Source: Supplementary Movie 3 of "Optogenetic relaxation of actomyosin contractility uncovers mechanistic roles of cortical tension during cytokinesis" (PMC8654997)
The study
The authors build a light-controlled tool, OptoMYPT, meant to act on non-muscle myosin II, the motor that makes actin networks contract. Blue light makes a membrane anchor (Stargazin-mEGFP-iLID, not shown here) bind SspB. SspB is fused to a piece of MYPT1 (residues 1-169) that binds the phosphatase PP1c, which can remove phosphate from myosin light chains. They test the tool in cultured cells and Xenopus embryos.

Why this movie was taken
It belongs to the tests of local illumination in single MDCK cells (dog kidney epithelial line). Both panels show the same field. Left: SspB-mScarlet-I-MYPT169, the light-recruited part of the tool. Right: Lifeact-miRFP703, which labels F-actin. Both are shown in grey. The cyan rectangle marks the area given blue light (500 ms pulses every 20 s). The clock runs from 00:00 to 01:00, most likely hours:minutes, over 31 frames (about 2 min apart if so). Scale bar 20 µm.

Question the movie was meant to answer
Does local blue light change the cell's shape or edges, and if so, where relative to the lit area?

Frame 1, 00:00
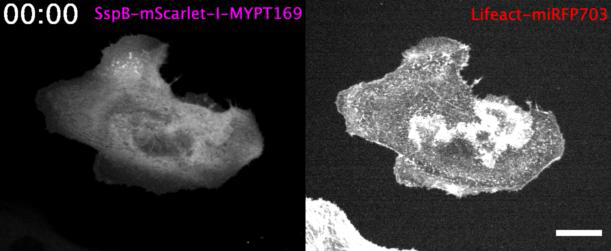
This MDCK cell is spread without touching its bright neighbour, and its outline reflects a balance of forces. Actin polymerization pushes the margin outward, while myosin II, active when its light chains are phosphorylated, tensions the cortex and actin bundles and pulls inward through adhesions. The experiment aims to tip that balance locally: lit membrane should capture SspB-MYPT169, which should bring PP1c to nearby myosin and lower contractility. Whether the edge then relaxes outward, or other regions pull in, is the question.

No lit area is marked yet, so this is probably the baseline. SspB-MYPT169 is spread through the cytoplasm with no enrichment at the edge, as expected of an unrecruited pool; it is weaker over an oval that is probably the nucleus and in the peripheral skirts, where the cell is likely thinner. Lifeact shows fine actin arcs along the smooth flank and at the blunt end, scattered puncta, and a dense branched mass beside the nucleus. The unrecruited tool is also about a third brighter over this mass, so cytoplasm is thicker there: probably large dorsal ruffles. The cell is already polarized into several lobes, with a deep notch in one flank whose concave edges suggest tension. Thin spikes and a faint lamella in the notch could be protrusions or remnants of retraction, so spontaneous edge movement must be considered. Myosin activity itself is not labelled.

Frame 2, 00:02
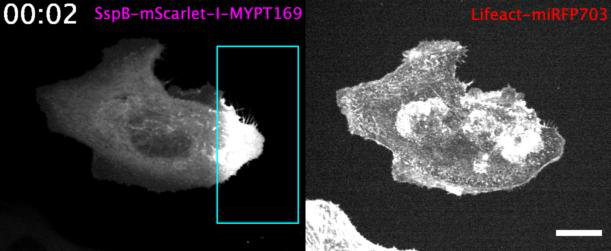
The lit end of the cell has captured SspB-MYPT169 at its membrane within one frame, so blue light has switched on iLID binding there. The signal saturates over about half of the lit end and falls off steeply near the border, while the unlit cytoplasm dims by about 15%. That fits a freely diffusing pool being drained into a local membrane trap. Faint threads and spots over the unlit cell body may be membrane folds or internal membranes carrying some activated anchor.

The first movement at the lit end is mixed, not outward. The tip stays put, but the flank beside it pulls in by up to 5 µm and leaves a fringe of thin spikes, probably retraction fibres, now easy to see because recruited tool lines them. Next to it, a lamella in the notch gains about 5 µm across the light border, while the unlit lobe on the far side of the notch draws in by about 4 µm. So soon after light-on, these changes may continue movements already under way; PP1c and myosin are not labelled. The dense actin spreads apart as mobile fronts, one forming an arc over the unlit body and another moving about 5 µm toward the lit tip, which favours dorsal ruffles over a stable structure.

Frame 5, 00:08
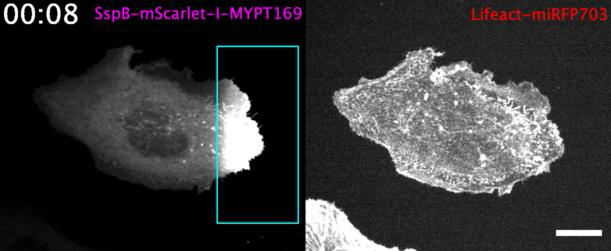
The cell is now spreading along its notched flank while the unlit lobe beyond the notch withdraws. A thin, scalloped lamella fills much of the notch and continues into the lit area, gaining up to 8 µm. The lit flank that had pulled in deepens until 00:04, then fills out, and the shoulder advances about 5 µm as a rounded sheet rich in SspB-MYPT169. Lit area is now above its starting value, although the tip itself has not moved forward; its smooth actin arc has given way to a ragged edge. Reduced myosin tension on the cortex would fit these changes, letting polymerization win there. The lamella predates strong recruitment and extends beyond the lit area, however, so light may only be boosting existing protrusion.

The unlit lobe shortens and narrows, drawing in by up to 8 µm, perhaps because contractility persists there. The dense actin does not simply disperse: one front runs over the unlit body to the base of the notch lamella, and another travels toward the lit tip at about 2 µm/min, reaching furthest at 00:06 before it breaks up. Both behave like travelling dorsal ruffles. They reach margins that are protruding, so a delivered actin wave is a second possible cause of the spreading besides lower tension.

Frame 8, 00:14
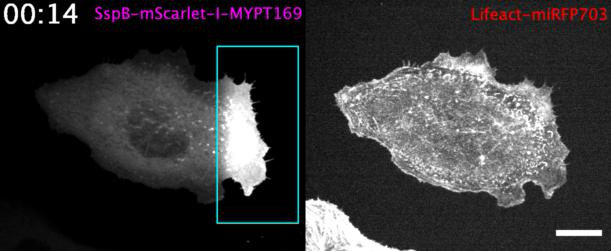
The lit end is now spreading mainly sideways rather than forward. Its corner on the smooth flank, little changed earlier, pushes out a thin lobe that gains 10–12 µm, while the foremost tip gains only about 2 µm; the lit area of the cell grows by more than a third. SspB-MYPT169 fills this lobe, so the new membrane also carries the recruited tool. Locally reduced myosin tension would let actin polymerization extend such a sheet, though myosin activity remains unseen.

The gain is not uniform. The lit shoulder rounds out first, then becomes straight-sided with concave scallops between spikes, probably retraction fibres, so some of this edge still pulls back.

Unlit margin is active too. The lobe beyond the notch withdraws by up to 7 µm more and merges into the flank, while the notch lamella advances beside it, away from the light. Just outside the light, another lobe grows along the smooth flank, separated from the lit one by a cleft. Relaxation may spill over the border, or this may be spontaneous ruffling. The far unlit tip barely moves and total unlit area is nearly unchanged, because lobe retraction there is offset by the new lamellae. Retraction away from the light is therefore present but still local.

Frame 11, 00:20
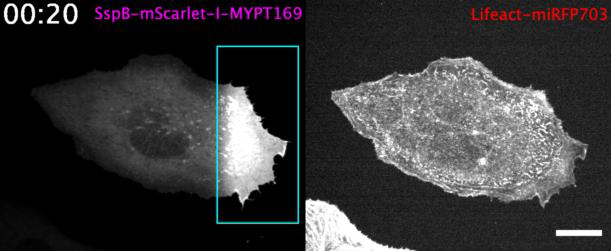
The lit end is now driving forward, whereas earlier it gained mostly sideways. The cleft between the lit and unlit lobes narrows from 00:16 and is nearly filled by 00:20, leaving one almost continuous thin sheet, and the foremost tip advances steadily, about 8 µm overall. The sheet carries recruited SspB-MYPT169 but is dim in Lifeact, with short, curled actin structures confined behind it; many of these also show the membrane-recruited tool, so they are probably dorsal ridges or microvilli. The sheet is probably a flat lamella extending beyond the denser cell cortex, consistent with polymerization outpacing weakened contraction.

Protrusion remains contested. By 00:20 the broad front has sharpened into points separated by concave edges, with bright rims that may be folded membrane. The lit shoulder draws back about 4 µm, so recruitment alone does not guarantee advance everywhere.

Outside the light, the notch lamella subsides into a smooth bulge and the flank where the former lobe stood draws in by up to 6 µm, while the smooth flank pushes out a small lobe and the far tip creeps slightly outward. Net gain is thus almost entirely at the lit end. This contrast strengthens the case for a local light effect, although spontaneous polarization remains possible.

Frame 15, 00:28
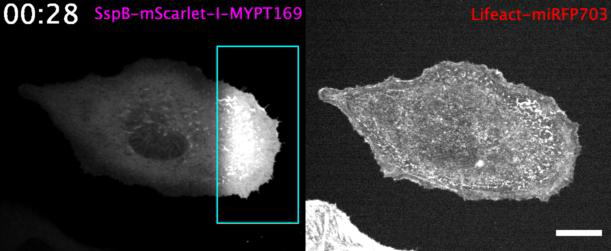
The lit end is now rounding into a broad, convex front rather than gaining much ground. The foremost point falls back about 3 µm while the margin beside it fills in by up to 6 µm, so lit area rises only about 4%. The scallops and points seen at 00:20 give way, after a hooked protrusion near the shoulder from 00:24 to 00:26, to a nearly even rim. SspB-MYPT169 stays strongly recruited, so the stalled tip does not reflect loss of the tool. A convex edge would fit weaker contractile pulling between adhesions, with protrusion averaged along the front, but myosin is unlabelled. The curled actin structures persist near the shoulder and thin out toward the smooth flank.

The unlit end is also active: its tip extends roughly 6 µm away from the light, narrowing into a knobbed process between actin-lined, concave flanks, perhaps squeezed by retained tension. A lobe on the unlit smooth flank bulges by about 6 µm, then smooths into the margin, so unlit area peaks near 00:26. The flank of the former lobe still draws in by about 3 µm. At this stage the unlit end as a whole is elongating, not retracting, which argues against simple migration toward the light.

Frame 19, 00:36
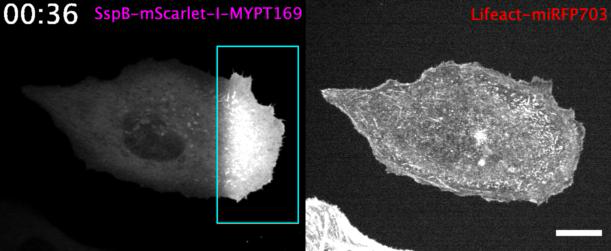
The cell now begins to polarize by area: the lit end gains about 14% while the unlit part loses about 3%. Lit protrusion resumes along only part of the margin. The shoulder barely changes until 00:30, then bulges and by 00:36 has pushed out a squared, spiky lobe, gaining about 7 µm sideways. This lobe carries SspB-MYPT169 but little Lifeact signal, like the earlier thin lamella. Beside it, equally lit margin hardly moves, drawing in by no more than about 1 µm, so a smooth concave notch forms because its neighbours advance. Patchy adhesion or polymerization, or residual tension along that stretch, could hold it back despite recruitment. The foremost margin regains about 2 µm.

At the unlit end, the knobbed process tapers to a point by 00:32 and shortens by about 1 µm, and the flank that had bulged on the smooth side draws in by up to 3 µm. The far unlit part thus loses about a tenth of its area, mostly at its sides rather than its tip: the start of retraction away from the light. The curled actin structures behind the lit margin become less distinct, while a compact actin cluster, perhaps a dorsal fold or actin focus, appears over the unlit body from 00:34. Actin remodelling is thus not confined to the light.

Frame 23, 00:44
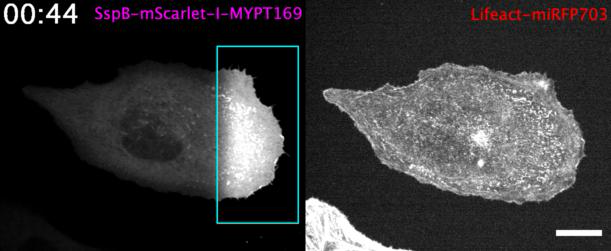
The lit end is now consolidating ground while the unlit end keeps pulling in its sides. The squared lobe on the shoulder widens into a rounded sheet by 00:38, gaining roughly 2 µm, then stalls. Its rim brightens in Lifeact at 00:40 as an actin focus forms just behind it. The focus intensifies by 00:42 and persists while the lobe settles into a broad, spiky shoulder joined to the unlit flank. This looks like a thin lamella folding back or building denser actin as it stops, possibly around new adhesions. The focus shows that lowered contractility, if present, does not prevent local actin assembly. The notch beside the lobe opens into a shallow concave slope, and the foremost margin holds despite continued SspB-MYPT169 recruitment. Protrusion may have reached a new balance with membrane tension or adhesion.

The unlit tip moves back only about 1 µm, yet both flanks behind it draw in by 2–3 µm and the far unlit part loses roughly another 8% of its area. Retained contractility, or a rise in it, would explain this if adhesions hold the tip. Curled actin structures again stand out behind the lit margin, so their earlier fading was temporary. The actin cluster over the unlit body enlarges without moving.

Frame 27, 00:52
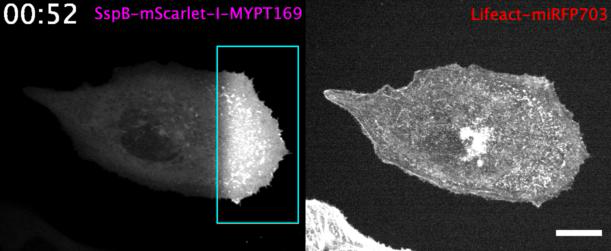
The lit end is now redistributing its margin, while slow retraction of the unlit end continues. A pointed protrusion forms at the front by 00:48, about 3 µm ahead of its 00:44 position, and keeps roughly 2 µm of that by 00:52; the former notch straightens. Toward the smooth flank, the rim brightens in both markers at 00:50, then draws in slightly by 00:52, leaving a spike; this looks like a lamella folding back. Lit area peaks at 00:48 and returns to its 00:44 value. SspB-MYPT169 stays recruited but is dimmer and looks more clumped. Its pattern partly follows Lifeact, so some clumps are probably actin-rich membrane ridges, though internalized membrane is possible. The actin focus at the shoulder fades from 00:46, so it was transient.

Outside the light, small actin patches appear at 00:48 near the nuclear side facing the lit end and join the growing cluster, producing an intense, branched mass by 00:52, about three times its earlier area. A dorsal ruffle or actin-rich cortical patch is likely; whether it responds to local relaxation is unknown. The unlit flanks draw in by about 2 µm, so the process narrows and the far unlit part loses roughly another 9% of its area, while its tip stays anchored. Tension there seems to act on the sides first.

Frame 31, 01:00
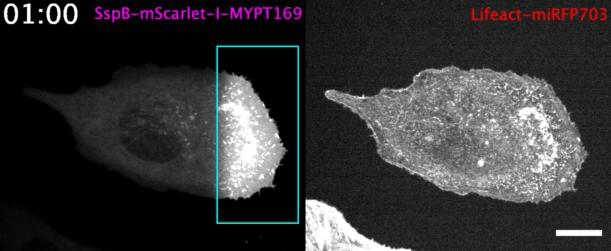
The cell sends a dense actin structure from beside the nucleus into the lit end, like a travelling dorsal ruffle or actin wave. The mass stretches into an arc that touches the light border at 00:56, lies mostly inside by 00:58 and forms a crescent by 01:00. Its leading side averages about 4 µm/min, somewhat slower than the roughly 7 µm/min of circular dorsal ruffles in fibroblasts [PMC4289068]. A separate round actin focus, present since the first minutes, stays put, arguing against bulk flow. SspB-MYPT169 brightens over the arc already outside the light, and much more strongly once inside, so folded membrane or thicker cytoplasm travels with the actin. Lower cortical tension could favour its path, but a front took a similar route in the first minutes, so the direction may be the cell's own habit.

The wave is still about 10 µm from the lit margin, so its effect on the edge is untested; the tip slips back about 1 µm and the shoulder rounds off. Retraction of the unlit end speeds up: its flanks draw in by up to 4 µm and the far part loses 17% of its area, leaving a thin process whose tip moves only about 1 µm. Over the hour the lit end more than doubles in area and the unlit part shrinks by about 12%. Local relaxation with contraction elsewhere fits; causation remains unproven in this cell.

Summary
Blue light is meant to open iLID on the membrane anchor, which captures SspB-MYPT169. MYPT169 should then bring PP1c to myosin II and lower contractility locally. Neither PP1c nor myosin activity is labelled here. Before light (00:00), SspB-MYPT169 was cytoplasmic and the cell was already lobed, with large dorsal actin ruffles. By 00:02 the lit membrane had captured the tool and the unlit cytoplasm had dimmed, as expected when a diffusing pool is trapped. The lit end first drew in on one flank, then spread in stages: shoulder by 00:08, opposite corner by 00:14, front by 00:20, shoulder again by 00:36. It then plateaued, its tip about 10 µm further out and its area more than doubled (about 640 to 1,430 µm²). Unlit margin retracted in two phases: the lobe beside the notch withdrew by 00:20, and from about 00:26 both flanks of the far end pulled in, leaving a thin process. From 00:52 to 01:00 a dense actin structure travelled into the lit end.

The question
Yes, the cell changed shape on both sides of the light border. Its net protrusion was in the lit area: compare 00:00 with 00:08, 00:14, 00:20 and 00:36. Its net retraction was outside: unlit area fell by about 12% from 00:26 to 01:00, and the far unlit part lost over a third, with flanks moving in by 6–7 µm. The far tip first extended and then slipped back about 3 µm, ending several micrometres further out than at the start, so retraction came from the sides, not the tip. Recruitment preceded most spreading and the late retraction, which fits local relaxation. Yet the cell was already active, the baseline is a single frame, the lobe was withdrawing within the first two minutes, and some lit edge retracted. This movie has no light-off phase or MYPT-free control. In the paper's companion movie (Supplementary Movie 2), a lit cell without MYPT169 lost about 17% of its area in the lit zone, while one with MYPT169 gained about 44%; that cell was already gaining there before light. This supports a MYPT169 effect on protrusion, but two cells cannot settle it, and they do not test the far-side retraction.

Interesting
First, protrusion at the lit end was followed by slow retraction of the unlit end, which did not recruit the tool. Myosin left active there may simply win once the lit end yields, or spreading may raise membrane tension and activate Rho far away, as reported for Rac-driven protrusion [PMC13279283]. The retraction is clear; its mechanism is a guess. Imaging Rho activity and myosin light chain with paxillin would distinguish these and show why the tip stays anchored.

Second, the actin mass beside the nucleus became an arc moving about 4 µm/min into the light (00:54–01:00). It could be a dorsal ruffle or cortical wave steered by low tension, but another front moved toward the same end in the first minutes, so guidance by light is doubtful. Moving the lit area, with volumetric imaging, would test this.

Third, recruited SspB-MYPT169 faded from an early peak: over half of the lit end was saturated at 00:04, about 20% at 00:20 and 3% at 00:52, with a punctate pattern, weaker toward the rim. The unlit pool fell too, so dilution over the enlarged lit membrane or bleaching is likely. Some puncta match Lifeact, suggesting membrane ridges, but internalized anchor is not excluded. Imaging the anchor with endosome markers, plus a bleaching control, would separate these.

